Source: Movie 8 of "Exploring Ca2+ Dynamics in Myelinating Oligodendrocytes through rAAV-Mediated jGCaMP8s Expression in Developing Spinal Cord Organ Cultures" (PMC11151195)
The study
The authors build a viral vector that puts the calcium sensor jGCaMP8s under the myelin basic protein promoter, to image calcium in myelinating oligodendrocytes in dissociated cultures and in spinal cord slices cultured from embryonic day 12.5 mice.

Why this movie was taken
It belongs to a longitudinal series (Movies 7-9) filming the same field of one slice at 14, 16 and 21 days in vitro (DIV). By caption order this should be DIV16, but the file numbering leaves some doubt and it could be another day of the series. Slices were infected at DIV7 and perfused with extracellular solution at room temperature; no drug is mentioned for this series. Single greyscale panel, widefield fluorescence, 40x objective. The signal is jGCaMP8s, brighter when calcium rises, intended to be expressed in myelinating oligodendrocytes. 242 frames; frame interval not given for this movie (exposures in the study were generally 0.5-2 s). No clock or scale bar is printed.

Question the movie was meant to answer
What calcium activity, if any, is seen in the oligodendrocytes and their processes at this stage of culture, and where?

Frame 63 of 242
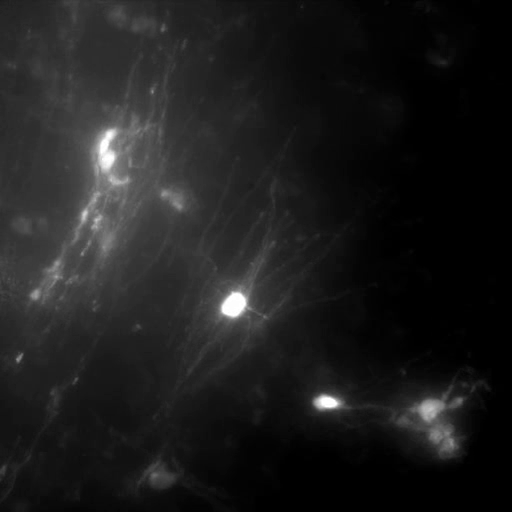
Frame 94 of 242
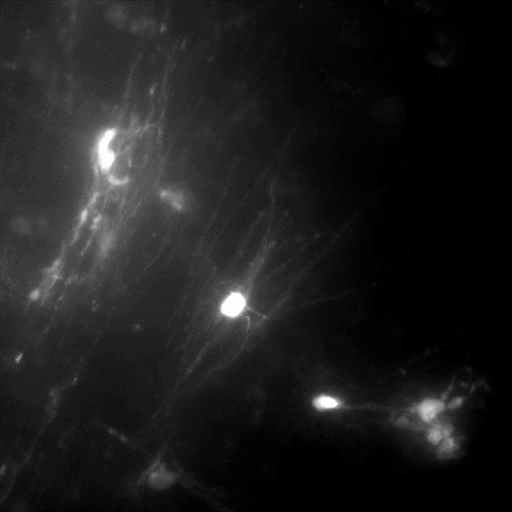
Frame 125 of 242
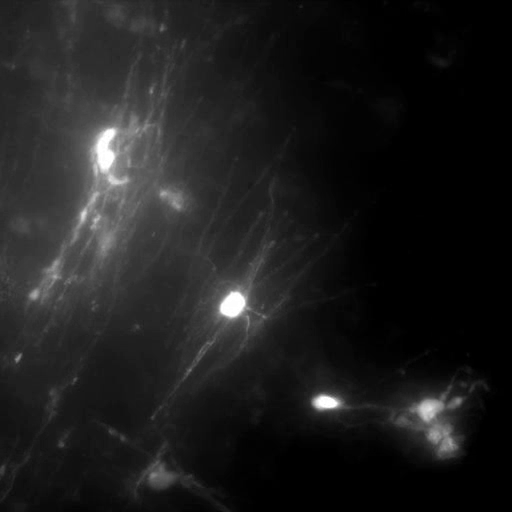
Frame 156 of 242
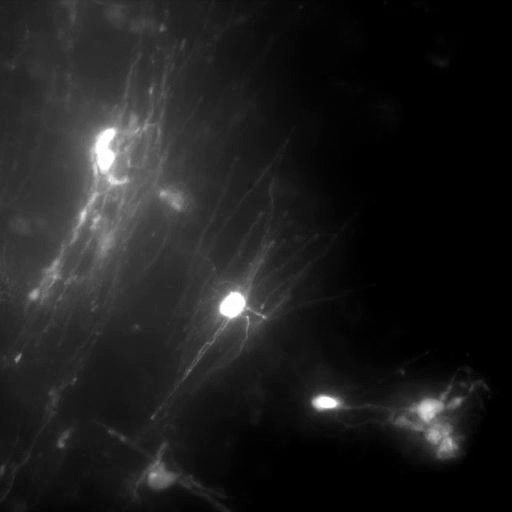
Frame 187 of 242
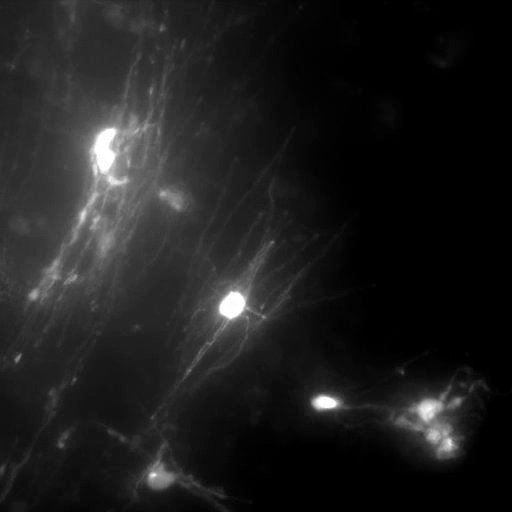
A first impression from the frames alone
Step onsets in oligodendrocyte processes may be locked to flashes of the blurred cells. Many onset times in the notes fall on or just after a flash of a blurred body. The pairs (flash, then step) are about 55 and 55 (branch beside the beads), 69 and 71 (segment by the lower cell), 88 and 88 (curved process), 101 and 102 (middle of the sheath), 143 and 144 (weak start of the bridge), 153 and 155 (bridge switches on), 163-164 and 163-165 (short sheath, lower soma), 178 and 180 (stretch beside that sheath), 195 and 194-195 (loop and strand), 229 and 229 (branch junction). Steps near 80, 125, 173, 211 and 222 have no listed partner. If real, network bursts or a shared ionic or transmitter signal could trigger long-lasting steps in whichever sheath is ready, so the steps would be spontaneous only in lacking a drug. No wave has to cross the field. The notes treated the two kinds of activity as separate. The match was found after the fact, and several bodies flash late in the movie, so chance matches are likely; the early pairs, when only one body flashed, count most.

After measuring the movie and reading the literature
Sheath calcium steps show no general flash lock
In this spinal cord culture, blurred cells flash with calcium fairly regularly, but calcium rises in the in-focus cell branches fell near a flash no more often than chance (70 of 195), so no general link is seen, although a weak one cannot be excluded.

First, what could not be tested: no movie shows these flashing cells with action potentials blocked, so cause is open. What follows concerns timing only.

Oligodendrocyte branches in this slice switch on at different times, many staying bright for tens of frames, while soft out-of-focus bodies brighten and fade. The first reader suggested that the flashes trigger the switches.

Both activities are real. Four blurred bodies flash; pooled, a flash begins every 13.9 +/- 1.9 frames. The named branch rises are there near the stated frames.

A general lock is not seen. I measured 620 pieces of process with their surroundings subtracted and found onsets without reference to flashes. Of 195 onsets, 70 fell near a flash, against 68 expected (p = 0.43). Before frame 139, the part said to count most, 15 of 57 matched against 19. Of the 23 largest, 9 matched against 8.5. A lag scan changed nothing. Over the whole movie, coupling of a fifth of the steps would be found 92% of the time, but a tenth only 54%; in the early part alone, a fifth only 57%.

Some results lean the other way. The reader's list is enriched: 12 of 15 steps lie near a flash peak (p = 0.011). It was chosen after the fact and leaves out large steps between flashes, near 97, 134, 174, 190 and 202, and its match windows cover 37-49% of frames; selection is my inference. Late large steps matched 19 of 40 against 13.9 (p = 0.037), which becomes 0.147 after correction over nine subsets.

The same field on other days agrees: 130 steps in Movie 7 show no coupling to four rhythmic bodies, and Movie 9 gives 33 of 414 against 30.6, though with only nine flashes. In Movie 7 none of six body pairs was synchronous. In the present movie two of six pairs were (NEb-E 6 of 7, SW-E 4 of 5), so shared pacing of the blurred cells cannot be ruled out. Their identity is unknown.

The paper does not analyse the flashes. Figure 4K shows asynchronous process transients at DIV16, and TTX left event frequency unchanged, in keeping with independent onsets. Neuron-free oligodendrocytes make local events; imposed axonal firing can evoke oligodendrocyte calcium elsewhere. What remains new is a negative timing test in one field. Weak coupling of a few sheaths is still possible.

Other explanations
(1) General trigger of most or many steps (over about 20%) by bursts or a diffusible signal: about 0.04. Against: 44 of 119 vs 41.6, with 92% sensitivity at 20% coupling. In Movie 7 the bodies have different intervals and 0 of 6 pairs are synchronous.
(2) Weak or subset coupling (about 10% of steps, or only late large ones): about 0.10. For: 19 of 40 late large steps vs 13.9, and a small trailing lean in the phase scan. Against: familywise p = 0.147, lag scan p >= 0.23, nothing in Movies 7 and 9.
(3) Optical bleed or compression producing the listed coincidences: about 0.01. Listed steps are local and mostly sustained. Bleed does contaminate NEb before 139.
(4) Focus or drift makes the steps: unlikely; onsets are branch-specific, though slow drift and brightening exist.
Against full independence of the bodies: in this movie NEb matches E (6 of 7, p = 0.003-0.007) and SW matches E (4 of 5, p = 0.046); the other four pairs do not. Shared pacing or similar periods cannot be told apart with so few flashes.

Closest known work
PMC11151195 (source, opened) is nearest: same movie and preparation, event frequency unchanged by TTX, which fits independently timed onsets. It gives averages only; left as new here is just a negative timing test in one field.
PMC7438061 (opened, passages): neuron-free rat oligodendrocytes make spontaneous local process transients by store-operated entry and internal release. Same local onset; differs in preparation.
PMC12148935 (opened, passages): optogenetic neuronal stimulation in zebrafish raises myelin calcium event frequency, and amplitude through mGluR5: the proposed kind of coupling, but imposed.
PMC10917689 (opened, passages): optic nerve firing evokes oligodendrocyte calcium through K+ and Kir4.1, blocked by TTX; evoked high-frequency firing.
PMC7198714 (abstract only, not opened): spontaneous network bursts in embryonic rodent spinal slice cultures.

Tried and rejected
Pooled and per-body flash trains; onset and peak reference; thresholds 1.5, 2.5, 4, 7 grey; early, late and regional subsets (central cell 15 of 36 vs 12.6, lower cell 10 of 32 vs 10.8, elongated group 13 of 28 vs 10.0; p 0.15-0.67); jitter, circular and phase nulls; corrected lag scan; downward steps; rise-rate average; seed maps; calibration and familywise correction. Results favouring a lock: the reader's list (p = 0.011 and 0.022) and late large steps (p = 0.037, corrected 0.147). First ROI method failed and was replaced. My calibration found 9% false positives for one test at nominal 5%, so that test is slightly lenient towards coupling, not against it. Frame interval is not given, so times are in frames.

